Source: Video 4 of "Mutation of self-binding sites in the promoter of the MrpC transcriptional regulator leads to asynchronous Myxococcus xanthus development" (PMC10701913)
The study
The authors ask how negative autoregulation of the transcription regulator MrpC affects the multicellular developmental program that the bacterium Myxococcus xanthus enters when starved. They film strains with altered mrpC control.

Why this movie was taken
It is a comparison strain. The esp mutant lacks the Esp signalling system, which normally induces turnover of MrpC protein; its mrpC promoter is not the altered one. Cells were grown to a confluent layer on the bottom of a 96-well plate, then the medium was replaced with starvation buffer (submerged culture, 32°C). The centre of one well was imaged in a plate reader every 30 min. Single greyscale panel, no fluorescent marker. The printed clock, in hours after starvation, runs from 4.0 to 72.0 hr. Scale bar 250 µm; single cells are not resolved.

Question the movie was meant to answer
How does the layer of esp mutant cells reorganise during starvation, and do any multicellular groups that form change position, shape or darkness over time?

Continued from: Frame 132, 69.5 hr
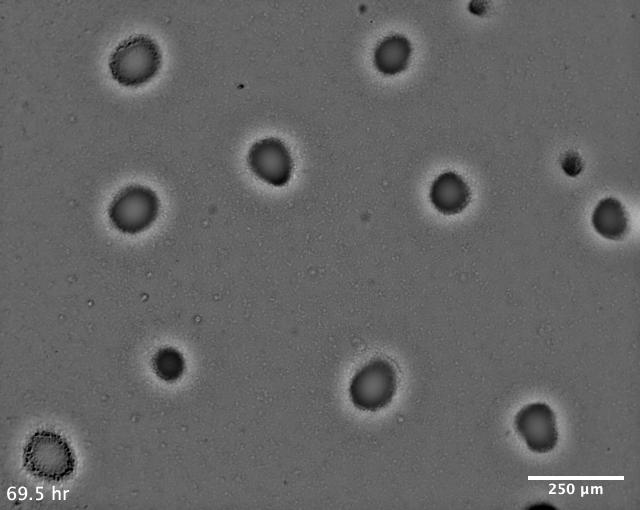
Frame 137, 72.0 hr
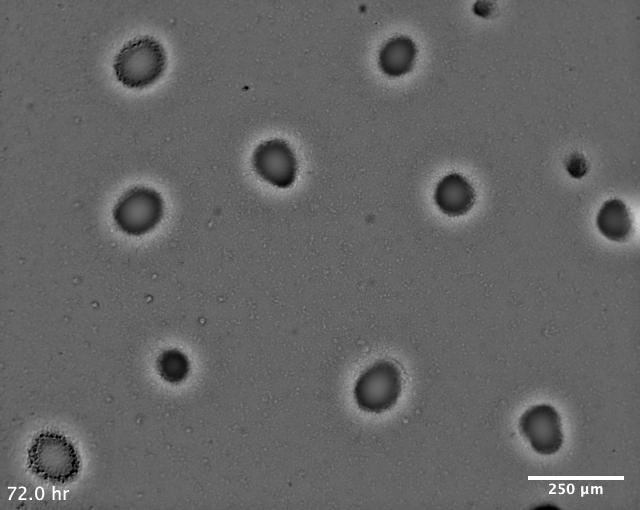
The esp mutant's mounds end the movie much as they have been since about 50 hr: anchored, with no visible shrinkage, merging or dispersal. Over these 2.5 hours they share the reference speck's net shift of roughly 15 µm and agree within a few micrometres once corrected. The filled-in margin stays dark, while the largest mound's faint crescent, the central mound's pointed side and the two rough rims persist, so irregular packing looks locked in. Small features of the surrounding layer also keep their places, with no sign of late recruitment.

Across the whole movie, cells without Esp crowded shallowly, built mounds abruptly at about 13-17 hr, packed them until roughly 32 hr, and afterwards only extended and filled a few margins. Apart from the largest mound, which shifted nearly 30 µm before 24 hr, the well-formed mounds stayed close to where they had formed. Mound cells are probably now immobile, many perhaps as spores, though neither is resolved. Losing Esp-dependent MrpC turnover therefore did not make these groups keep travelling. Intact autorepression may explain that, but only the altered-promoter strains can test it.

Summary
Starved *M. xanthus* cells glide and crowd together, and MrpC with FruA is known to drive their aggregation and sporulation. The esp mutant lacks Esp-induced MrpC turnover but keeps promoter autorepression. Its cell layer carried many small thickenings (4-5.5 hr) that weakened in place from 6 to 8.5 hr and darkened again, mostly at the same sites, from 13 hr. By 17 hr neighbouring patches had fused into about a dozen larger mounds, and laggards caught up by 20-21 hr. Nearly all mounds then contracted until about 31 hr, small ones most. Bright centres peaked around 20-25 hr and gave way to nearly uniform dark discs by 31.5 hr.

The largest mound moved nearly 30 µm between 18 and 24 hr before anchoring. After a plateau, a few margins extended outward from 38 hr, the mound near the lower border by about 15 µm, and then darkened by about 49 hr. The surrounding layer lost more than half its cell-scale texture, in two steps (about 16-26 and 36-46 hr), probably as moving cells left, lysed or stopped. Little changed after 50 hr. Sporulation and MrpC were never measured.

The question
The movie answers this clearly for position and partly for shape and darkness. The layer reorganises from shallow patches into compact mounds (13-17 hr). After 24-26 hr these stay anchored: relative to a fixed speck, centres mostly agree within about 5 µm (compare 26, 38, 44 and 72 hr). Before that, the largest moved about a fifth of its width (18-24 hr) and a few others shifted about 10 µm while contracting. No established mound merges, splits or disperses. Shape changes through early rounding, contraction and late one-sided extension. Mounds darken from 26 to 31.5 hr, but darkness cannot separate packing from dome shape or sporulation. In the paper's other movies, whose strains the files do not name, comparable mounds appear later (about 19 to 28 hr), and in Videos 2 and 3 groups split off and wander, which never happens here. One field per movie cannot show whether autorepression causes this stability.

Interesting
1. The early patches fade and revive at the same places: about 80% of the 5.5 hr sites are dark again at 13-14 hr, against 20% by chance. The layer may keep a physical memory, such as matrix or leftover cells, that guides aggregation once MrpC and FruA activity can retain cells. I am sure of the shared sites, not of the cause. Track sparse fluorescent cells and matrix with an *mrpC* or *fruA* reporter, with wild type in parallel.

2. Mound centres fade almost in step, reaching half by 26.5-28.5 hr whatever the mound's size, while widths shrink only about 5%. Cells may pack the interior, or the dome may flatten. I am confident it is not focus, because the fixed speck stays sharp. Confocal stacks would measure height and density; timed spore counts would test a link with sporulation.

3. From 38 to 44 hr the mounds near the lower and side borders put out thin grainy fringes, and the central one a small point, in differing directions. In Video 2, similar grainy crescents appear at about 36-38 h and then break away as travelling groups; here they stay attached and fill in. Late motile cells may exist in both, with retention differing. I am confident of the extension, less so of the parallel. Track labelled cells at the margins in both strains.

